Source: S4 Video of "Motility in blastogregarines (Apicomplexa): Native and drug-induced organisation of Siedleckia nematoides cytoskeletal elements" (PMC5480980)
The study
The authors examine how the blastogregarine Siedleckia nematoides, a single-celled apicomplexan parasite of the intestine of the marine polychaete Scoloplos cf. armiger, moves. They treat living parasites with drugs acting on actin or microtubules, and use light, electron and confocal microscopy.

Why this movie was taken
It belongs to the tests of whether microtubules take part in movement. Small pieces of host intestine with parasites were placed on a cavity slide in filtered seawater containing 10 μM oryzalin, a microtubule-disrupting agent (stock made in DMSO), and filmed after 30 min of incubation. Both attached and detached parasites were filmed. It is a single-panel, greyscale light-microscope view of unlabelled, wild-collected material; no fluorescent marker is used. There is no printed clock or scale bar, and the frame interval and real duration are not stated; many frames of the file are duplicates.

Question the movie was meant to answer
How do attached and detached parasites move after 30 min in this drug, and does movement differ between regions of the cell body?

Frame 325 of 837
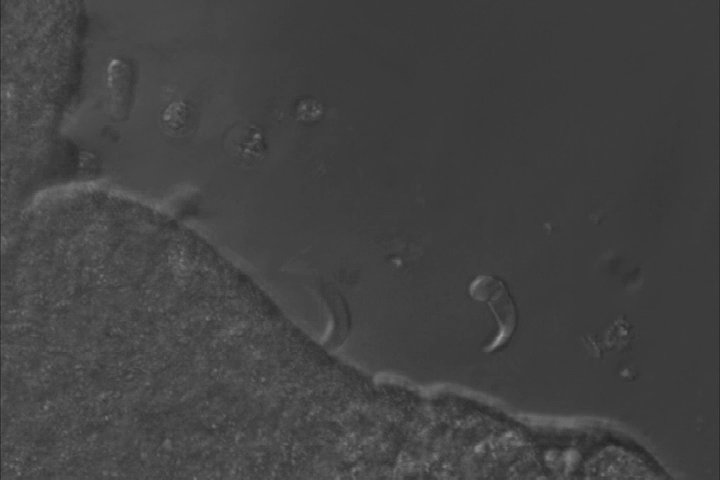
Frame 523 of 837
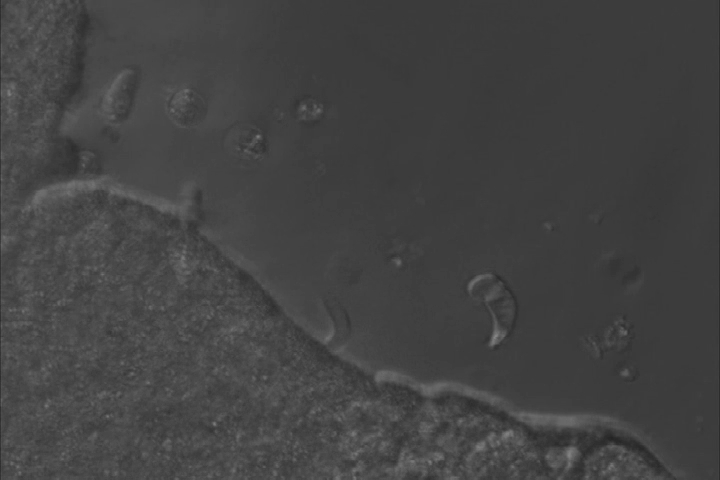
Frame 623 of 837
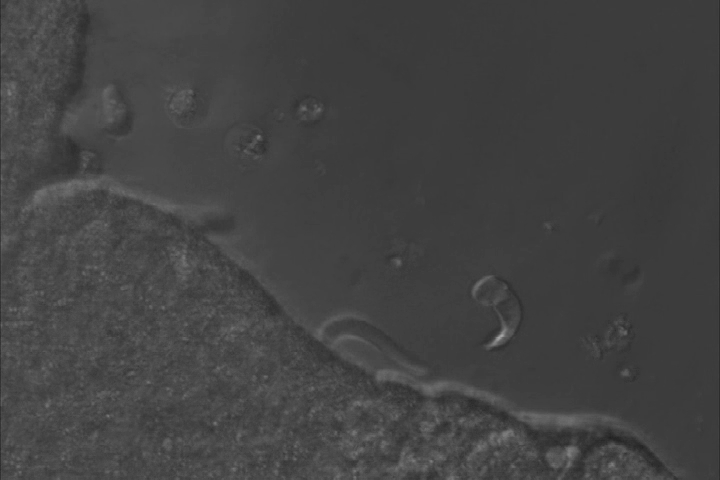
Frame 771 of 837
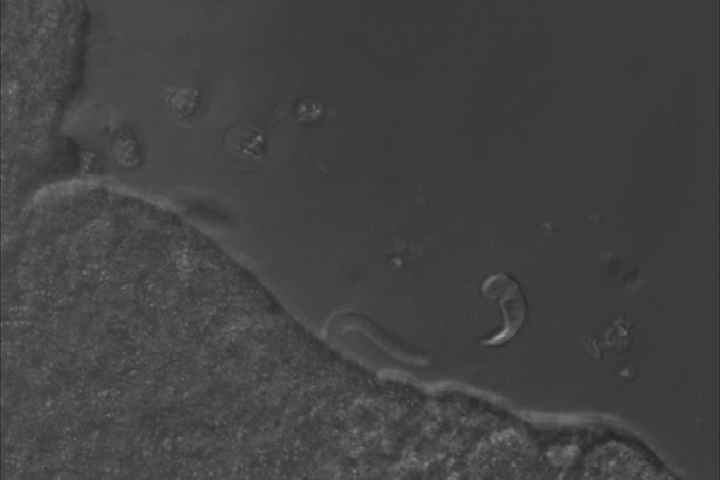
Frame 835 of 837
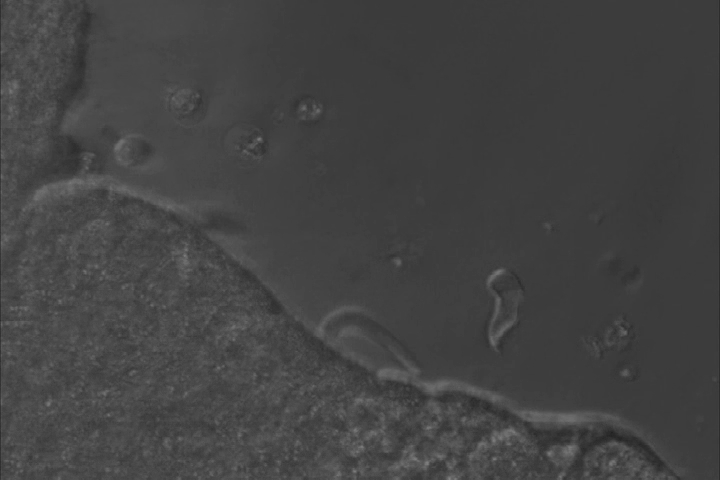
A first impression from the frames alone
Overswings settle into an every-other-stroke pattern. Strokes recur about every 68 frames. The overswings come near frames 325, 530, 669 and 803, so their spacing is about three strokes, then two, then two. The first four strokes (upright near 48, 120, 191 and 263) show none. From about frame 523 the sequence is overswing (523), ordinary (596), overswing (668), ordinary (739), overswing (803). This is more specific than overswings becoming commoner: it resembles a period-doubled beat, as if one stroke leaves a twist, strain or signal that alters the next. It could mark gradual change in a bending oscillator, perhaps through slow microtubule loss, but three alternations may be chance.

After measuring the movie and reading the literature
Parasite's big swings: every other stroke not proven
In one drug-treated worm-gut parasite, 4 of 12 strokes swung right over the base, the last three at every other stroke, but one run of five or six strokes is too little to prove a rhythm, and at least one untreated cell also swings to both sides.

The attached parasite rests bent to the right, sweeps upright and falls back about every 68 file frames. The first reader's sequence is right: 4 of 12 strokes swing over the base, reaching 102-111 degrees, while the other eight reach 54-72. The order is O O O O X O O X O X O X. The file repeats images, but each overswing covers several distinct ones.

Whether this is a rhythm cannot be told from twelve strokes. Tests that would settle it (longer records, more oryzalin cells, solvent-only controls) cannot be run on the supplied videos. The tests that can be run disagree. An alternating run this long turns up somewhere in 10% of random orders, and as many alternations in 21%. If one insists that the pattern lies at the end, as 'settling' implies, alternation of swing size is stronger than chance, P=0.012 after allowing for the choice of start. That result goes against a pure chance reading, but rests on six strokes of one cell and on an assumption made after seeing them. Beat intervals do not change after an overswing.

Overswinging is not peculiar to oryzalin. One untreated cell crossed to both sides in 8 of 8 cycles, with no alternation in extent, and a cell in cytochalasin D did so in 4 of 4 measured excursions. A second untreated cell stayed one-sided for about 14 cycles. Both stroke types therefore occur without this drug; switching between them within one cell was seen only here.

What decides the stroke type is untested. A fixed debris particle lies in the tip's path, and in short strokes the tip lingers near it; in stroke 4 it stays there while the base swings back. But in six of eight short strokes the tip had already passed the particle before stopping, and one overswing passed the same point freely, so it is not a simple barrier. Overswings also look dimmer when upright, which could mean a different swing plane or motion blur.

The source paper describes pendular motion and, under the drug, irregular turning from side to side, and gives mean beat frequencies. Its Figs 1, 5 and 7 show postures and fixed cells, not stroke order. Searches found no comparable report.

The most likely account is irregular pendular strokes with a short chance run. A stroke-to-stroke memory, or a reset by contact with debris, is not excluded. Oryzalin as the cause has no support from these movies. I score novelty 'not real' in the sense of not established: the overswings are real, the rhythm is unproven.

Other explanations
(1) Intrinsic stroke-to-stroke memory (period-doubled amplitude), about 15%. For: r=-0.97, P=0.012 end-anchored; r=-0.79, P=0.046 in strokes 5-12; no X follows X. Against: P=0.10 for such a run anywhere, 0.21 overall; absent in strokes 1-4; interval unchanged; no alternation of extent in 8 untreated cycles.
(2) Debris affects the stroke, possibly giving extrinsic alternation, about 15%. For: an immobile particle (shift no more than about 0.35 px) at 50.6 degrees; short strokes spend several images with the tip near it, down to 8-14 px in seven of eight; in stroke 4 the tip stays while the base swings back; the tip also returns to it after 3 of 4 overswings (frames 549, 685, 817), which could reset it. Against: in six of eight short strokes the tip had already passed the particle (57 degrees, 17-22 px) before stopping, so it is not a simple barrier; overswing stroke 5 passes the same point (57 degrees, 17 px) without being held; tip depth is unknown.
(3) Swing plane varies, about 30%, compatible with chance or with (2). For: second upright image dimmer in overswings (19-30 against 35-46, P=0.002). Against: faster strokes blur, and the comparison is partly circular.
(4) Progressive drug change, about 10%. For: first X at stroke 5. Against: P=0.14; the paper reports stiffening.
(5) Coupling to the neighbouring cells, about 5%. The detached cell cycles every 145 frames, near two strokes; phase at 325 does not fit, and ordinary strokes share the phases (by eye).
(6) Duplicated frames, under 2%.

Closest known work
Nearest opened paper: PMC5480980, the source. Same species and movie; reports pendular, side-to-side and irregular bending. Left as new: only the order of full and short strokes in this one cell, which is not established. PMC5669490 (opened): Selenidium pendula bends, twists and swings like a pendulum; no drug or stroke sequence in the passages read. PMC4924999 (search summary only, not opened): curvature-controlled beats of Chlamydomonas flagella. Searches found no report of alternating strokes in gregarines or blastogregarines.

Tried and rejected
Duplicate frames as cause. A whole-movie background was spoiled by slow tissue drift; replaced by a rolling one. A particle centroid was locked to its window edge; replaced by registration. Beat interval before or after overswing: no relation. Resting posture: position unrelated (P 0.13, 0.20), summed contrast lower before overswings (P=0.024, one of three features, background-dependent), not relied on. Withdrawn after checking: that two-sided swinging is the norm for the species (one of two untreated cells does not do it), and that the particle simply halts short strokes (six of eight had passed it).

